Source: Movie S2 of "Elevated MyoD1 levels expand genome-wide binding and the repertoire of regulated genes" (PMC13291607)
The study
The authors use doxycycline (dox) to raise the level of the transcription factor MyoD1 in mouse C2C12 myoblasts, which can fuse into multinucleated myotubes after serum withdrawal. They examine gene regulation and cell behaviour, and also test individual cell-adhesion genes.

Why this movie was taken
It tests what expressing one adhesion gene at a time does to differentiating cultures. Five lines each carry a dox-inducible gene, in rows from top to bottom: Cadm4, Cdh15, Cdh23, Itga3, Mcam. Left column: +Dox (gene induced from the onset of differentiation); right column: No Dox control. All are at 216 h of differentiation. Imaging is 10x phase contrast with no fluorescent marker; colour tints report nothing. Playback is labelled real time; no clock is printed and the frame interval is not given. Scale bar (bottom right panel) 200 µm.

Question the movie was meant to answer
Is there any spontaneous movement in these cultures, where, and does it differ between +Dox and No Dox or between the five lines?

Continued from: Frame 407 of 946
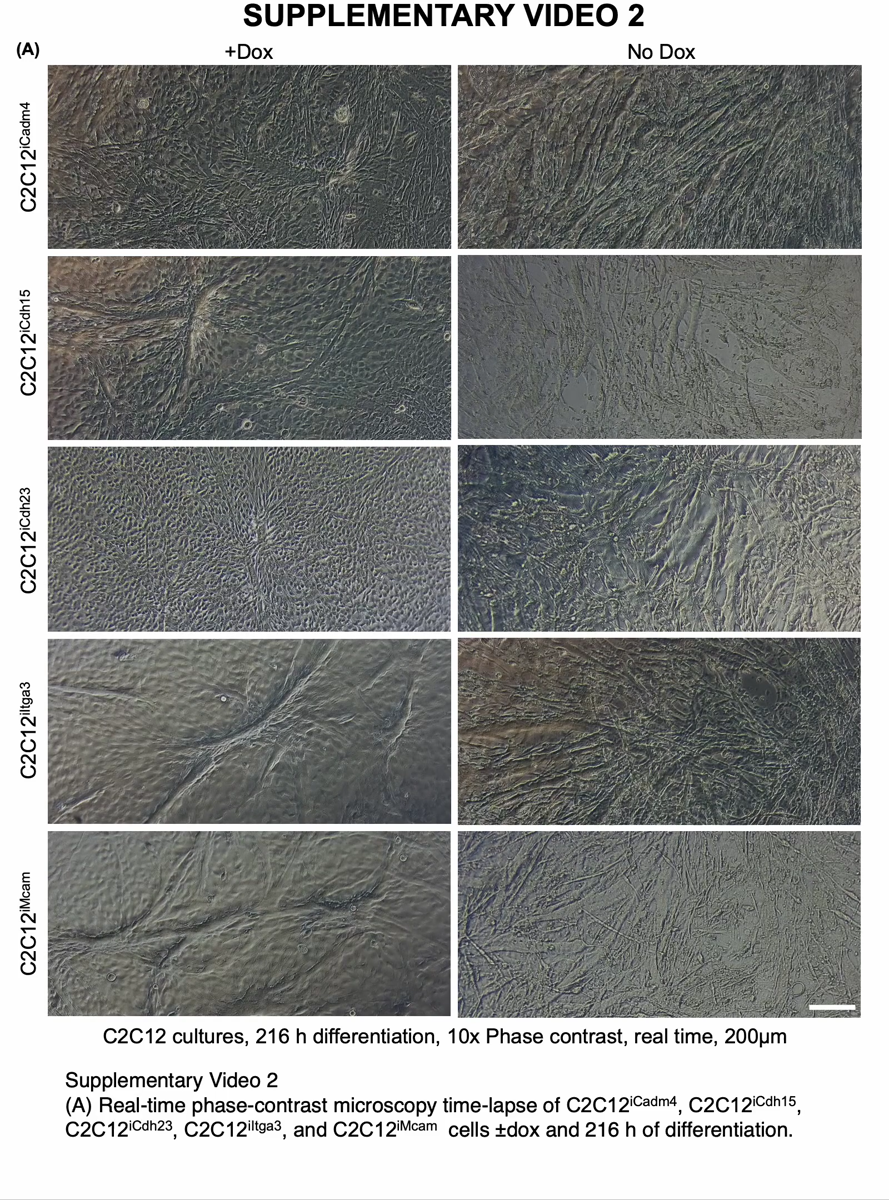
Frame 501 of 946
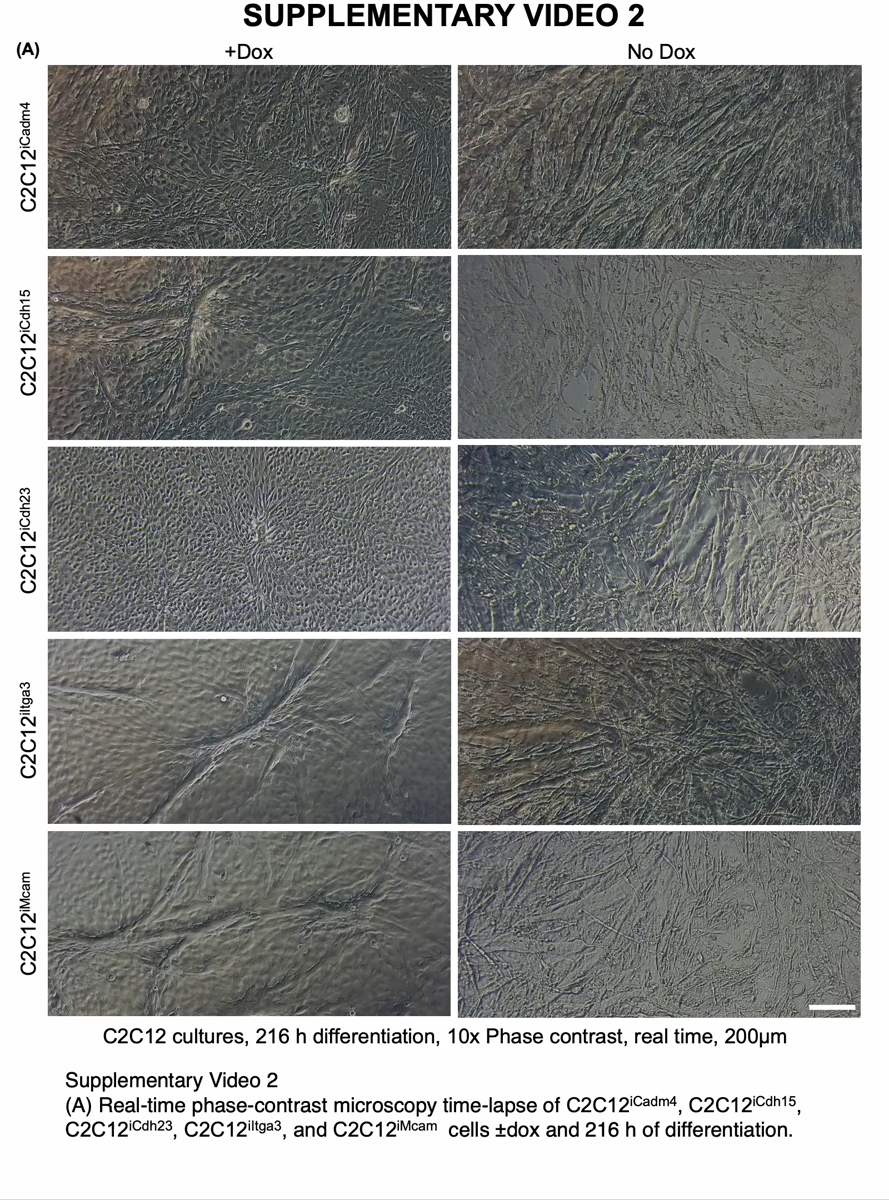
The Cdh23 focus contracts twice, and the first pull is held for nearly twenty frames, longer than most of its earlier ones. Repeated action potentials arriving before calcium has been cleared could add up into such a short fused contraction, although this movie records neither voltage nor calcium. The second pull has begun by the end.

The main Cadm4 focus contracts once and a smaller site in that sheet is caught shortened. The Itga3 cord contracts four times, and the Cdh15 ridge and three parts of the Mcam cord three times each. The No Dox Mcam field shifts briefly, but in bands across its whole width, as when the dish or camera vibrates; no single fibre shortens. The +Dox pulls instead stay confined to the same few structures.

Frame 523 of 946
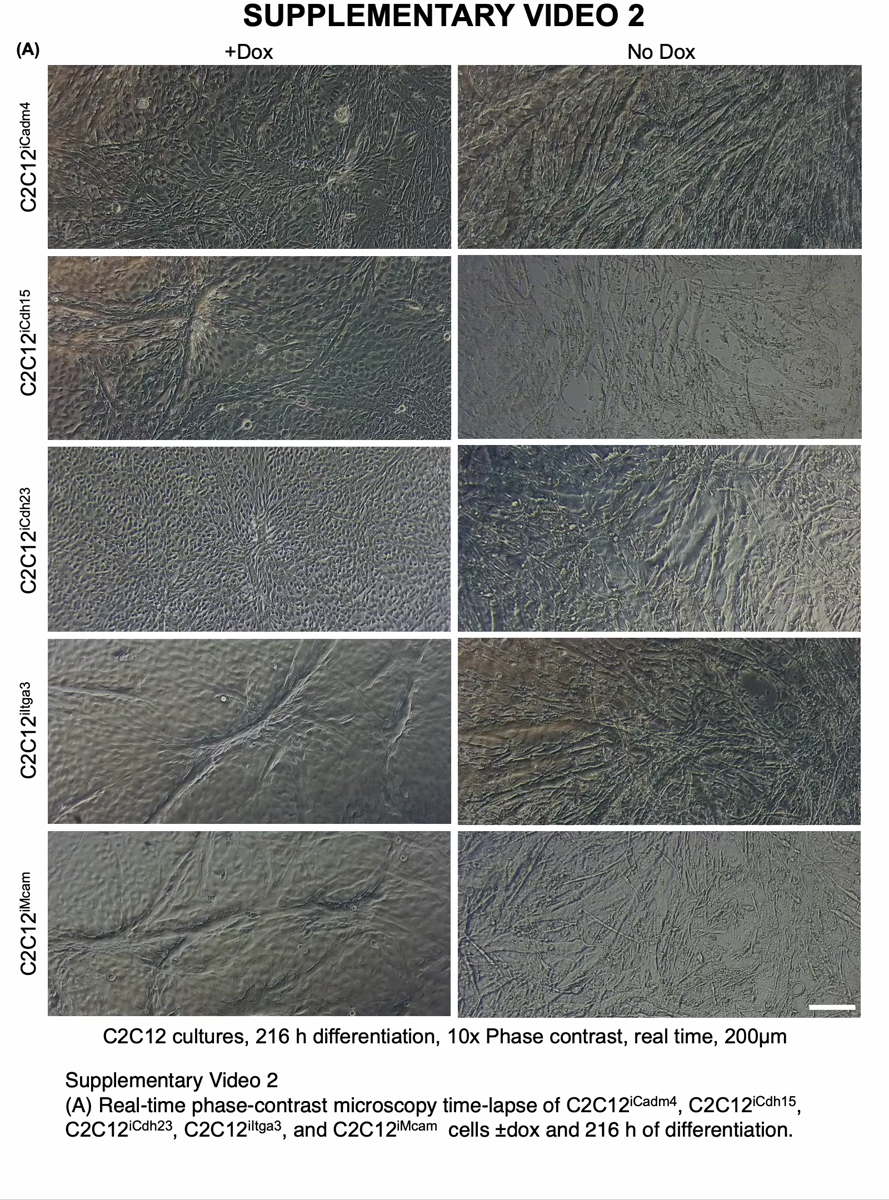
The +Dox sites pass through different phases of their cycles. The Cdh23 focus and the thickened end of the Mcam cord complete contractions and relax, the Cdh15 ridge also relaxes, and the main Cadm4 focus begins a new pull. The Itga3 cord is shortened again by the end. The No Dox fibres stay at rest.

The Mcam pull shows how a cord can shorten without sweeping its surroundings along. Cells on the two sides of the thickened end move toward each other by about 3-5 µm, so the pulls largely balance near the middle and the region as a whole need not travel. Myotubes pulling lengthwise would do this. The five uninduced fields act as quiet controls, although there is only one field per line.

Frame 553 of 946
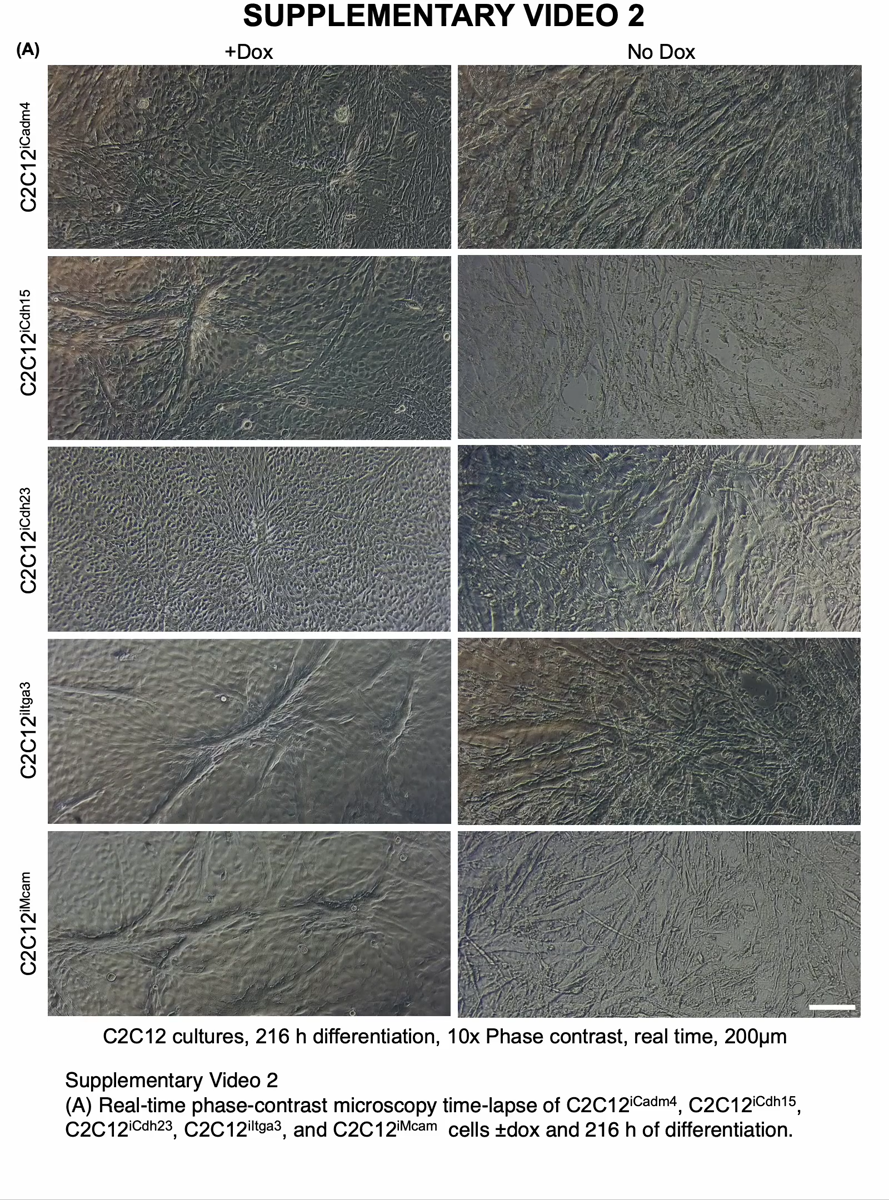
The Itga3 cord contracts a second time before it has fully relaxed, then returns to rest. Such overlap suggests it was excited again while calcium was still raised, or that neighbouring myotubes fired one after another. The Cdh15 ridge contracts once, as do two parts of the Mcam cord and a side strand beside it, while the Cadm4 focus relaxes and the Cdh23 focus is silent.

The No Dox Mcam field again shifts in bands across its whole width, which fits vibration and not a twitch. Fibres in the sparser No Dox fields, Cdh15 and Mcam, have fewer neighbours to restrain them and are easier to follow, yet none shortens. Crowding alone therefore probably does not hide the missing movement; absent excitation or immature sarcomeres are likelier. Density may vary with clone, plating or leaky expression.

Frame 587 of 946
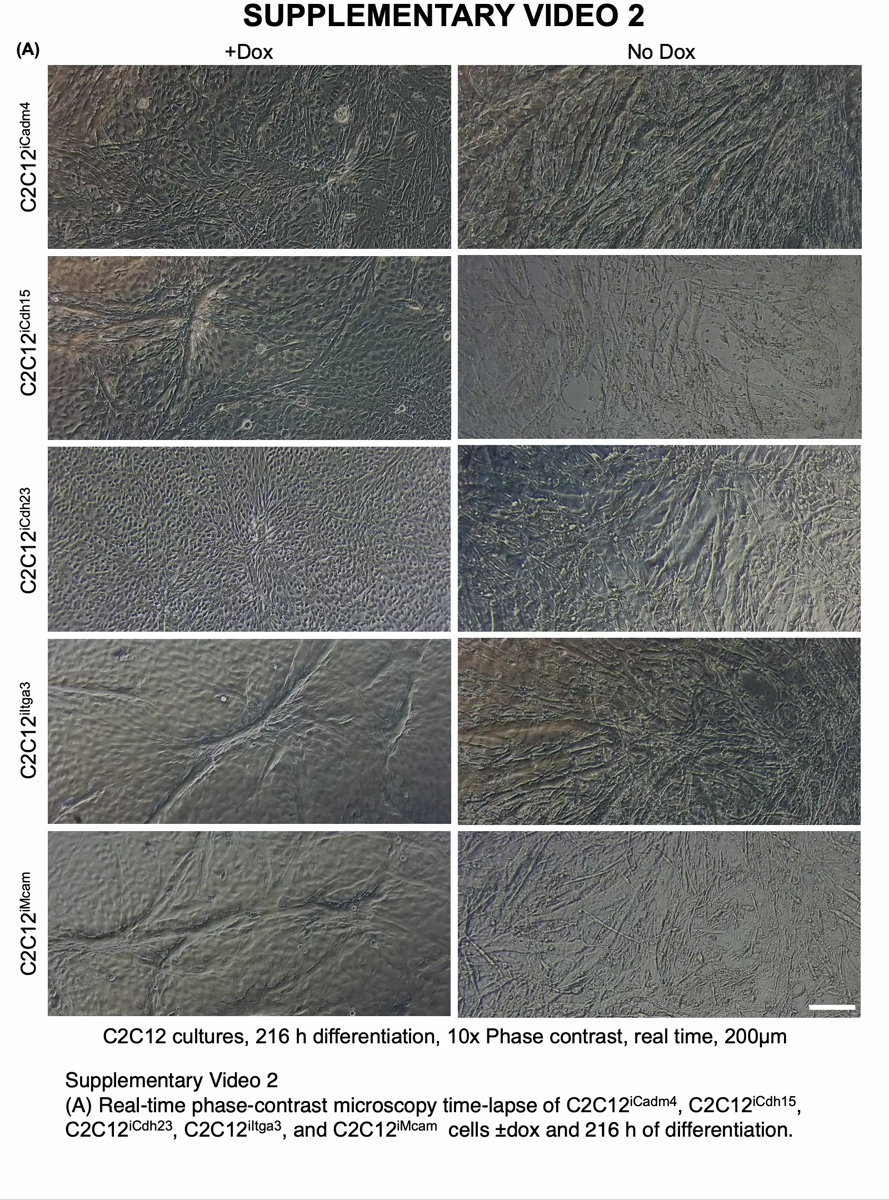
The main Cadm4 focus and the Itga3 cord each contract twice, the Cdh23 focus once, and the Cdh15 ridge and three parts of the Mcam cord once each. The No Dox fibres, crowded or sparse, hold their courses.

The rounded cell beside the Itga3 cord still does not move when the cord pulls. Alone it would be weak evidence, since a loosely attached cell could stay put while the sheet beneath it shifted, but the sheet between the cord and the neighbouring strand is equally still. The pull therefore dies out within a short distance of the cord. Firm attachment of the sheet to its matrix could absorb it. Itga3 pairs with integrin β1 to bind laminin in other cells, so stronger anchorage is possible, but this movie does not measure adhesion.

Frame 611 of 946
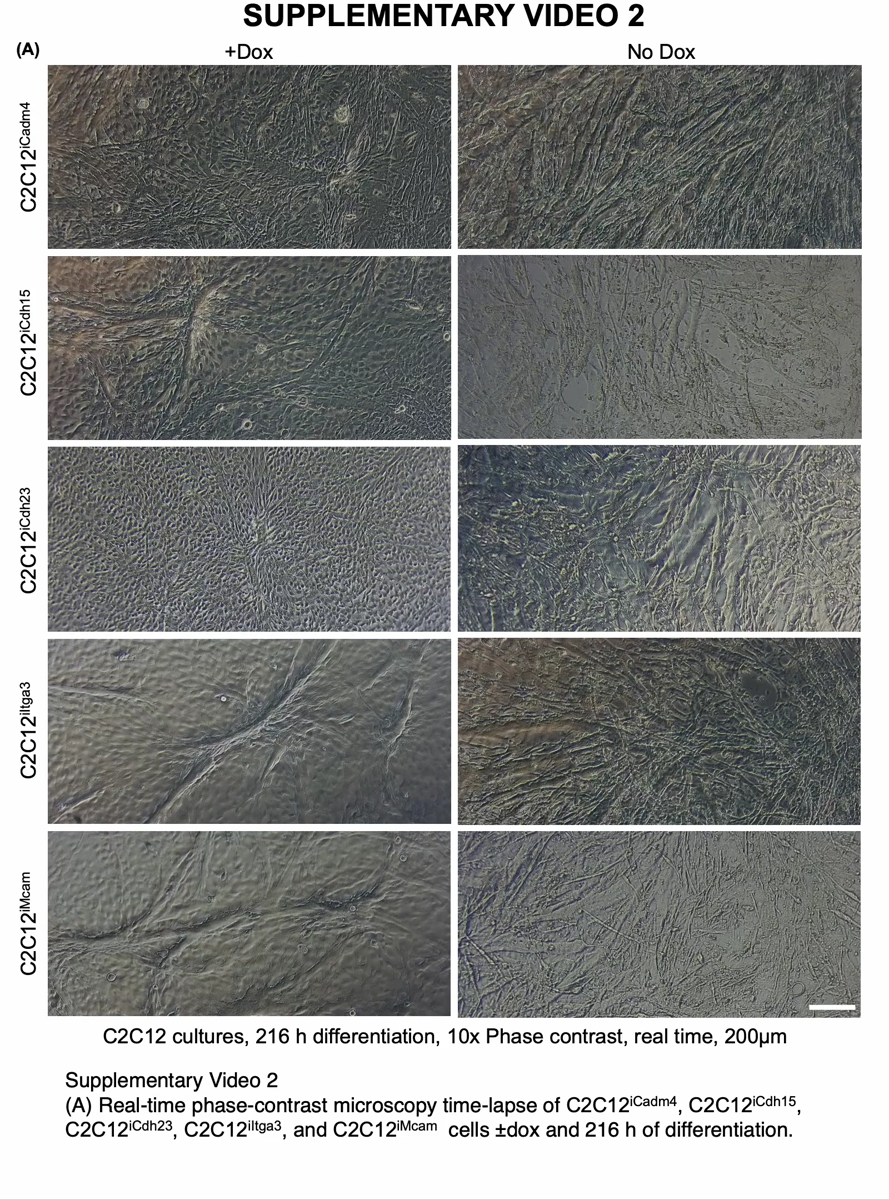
The Cdh15 ridge contracts once, and the elongated cells running into it are drawn inward. Those meeting it from one side shift about 2-3 µm and those along its lower part nearly 4 µm, in both cases toward the junction, while the rounded cells on the nearby sheet keep their places. The ridge is thus a meeting point for contractile cells and not merely a heap of crowded ones. Repeated pulling could have helped gather cells there, although this movie is too short to show it.

The Itga3 cord and each part of the Mcam cord also contract, while the main Cadm4 focus and the Cdh23 focus rest. M-cadherin is one of the cadherins implicated in myoblast adhesion and fusion, yet myoblasts lacking it can still fuse (PMC4728358), so its induction need not be the only route to contractile cells. The No Dox fibres stay still.

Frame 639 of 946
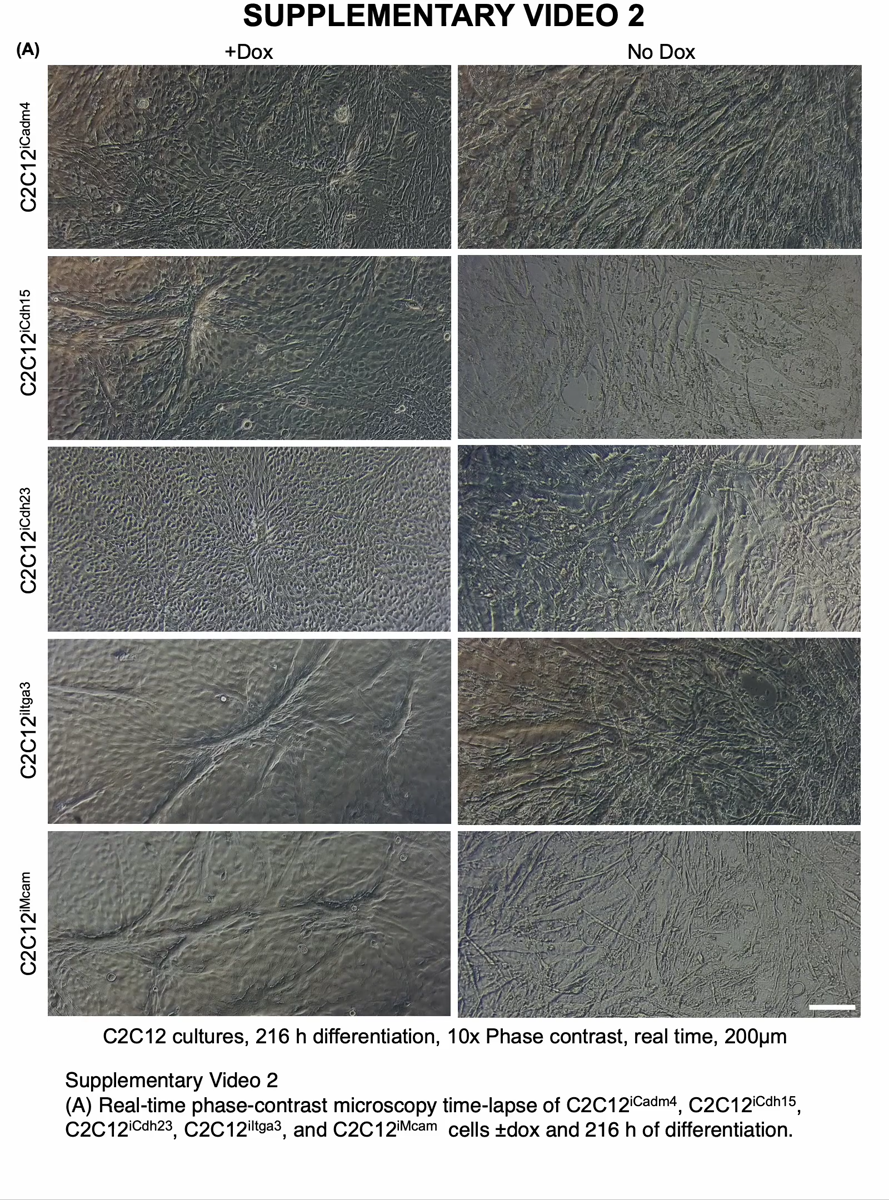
The two Cdh15 sites each contract once, the ridge and a second group of cells far from it, but they run on separate rhythms and coincide only at times. This is unlike the two halves of the Cdh23 focus, which always move together. Excitation apparently spreads within a bundle and not through the sheet between bundles, as expected if the short sheet cells are not electrically joined to the myotubes.

The main Cadm4 focus gives one brief, weaker pull, the Itga3 cord contracts once, and so do two parts of the Mcam cord and a thin strand beside it that relaxes slowly. The neighbouring Itga3 strand, itself cord-like, stays still, so elongated form alone does not ensure activity. The Cdh23 focus is silent. The No Dox fibres also remain still.

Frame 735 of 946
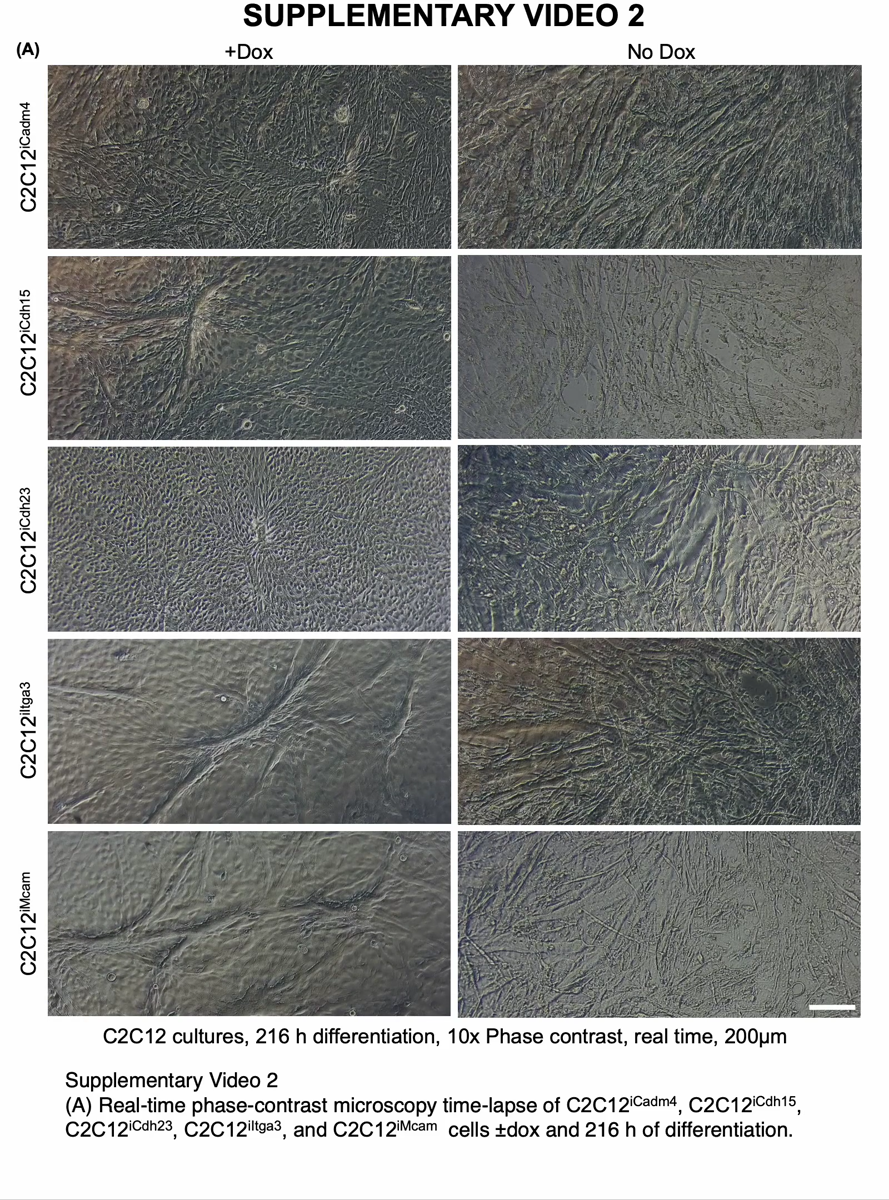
Twitching continues through this longer stretch in every +Dox line: two contractions at the main Cadm4 focus and two at the Cdh23 focus, three at the Cdh15 ridge, four in the Itga3 cord and three or four in parts of the Mcam cord. The site near the foot of the Cadm4 field that was active early has not fired again, so a site can also fall silent, perhaps through inexcitability or fatigue.

The No Dox fibres still show no twitch. That is a common state for this cell line: under conventional conditions, C2C12 myotubes hardly contract robustly on their own, probably because sarcomeres are poorly assembled (PMC4650824). Rhythmic depolarisation can promote that assembly, so the +Dox bundles may have matured further partly through their own activity. Anchorage to a stiff dish could also hide some No Dox force.

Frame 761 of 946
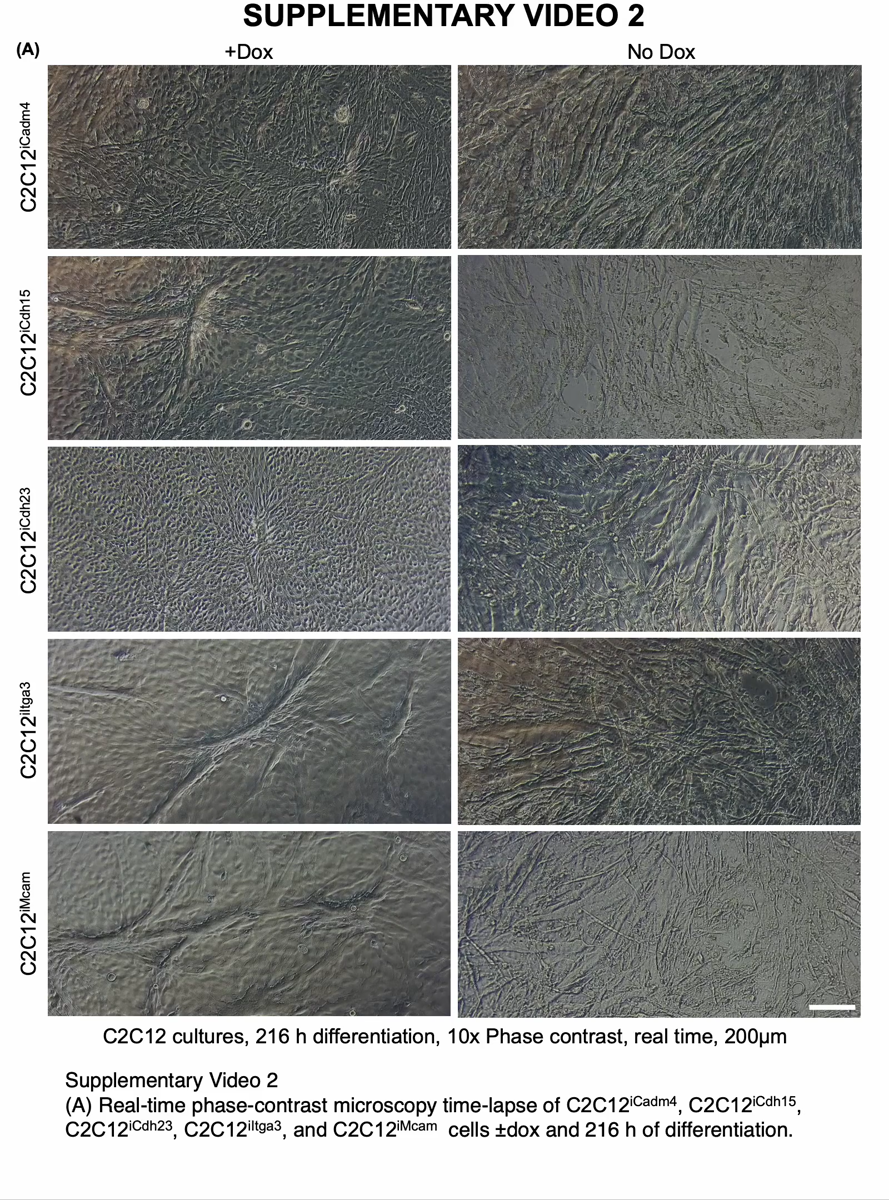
The main Cadm4 focus contracts once, the Cdh23 focus relaxes, three parts of the Mcam cord each fire once, and the Itga3 cord gives one pull at about half strength. The Cdh15 ridge finishes a contraction while its distant second site starts another. The No Dox fibres hold their courses.

Itga3 has a plausible link to making such muscle. In other myoblasts, integrin alpha3 associates with integrin β1 during fusion, and lowering its level reduces fusion (PMC3645998). Induced Itga3 could therefore favour fusion or anchor myotubes so that they mature under load. The other four proteins work differently, however, and their cultures twitch too. Shared movement suggests either that several kinds of adhesion reach the same outcome or that dox itself, common to all five, contributes.

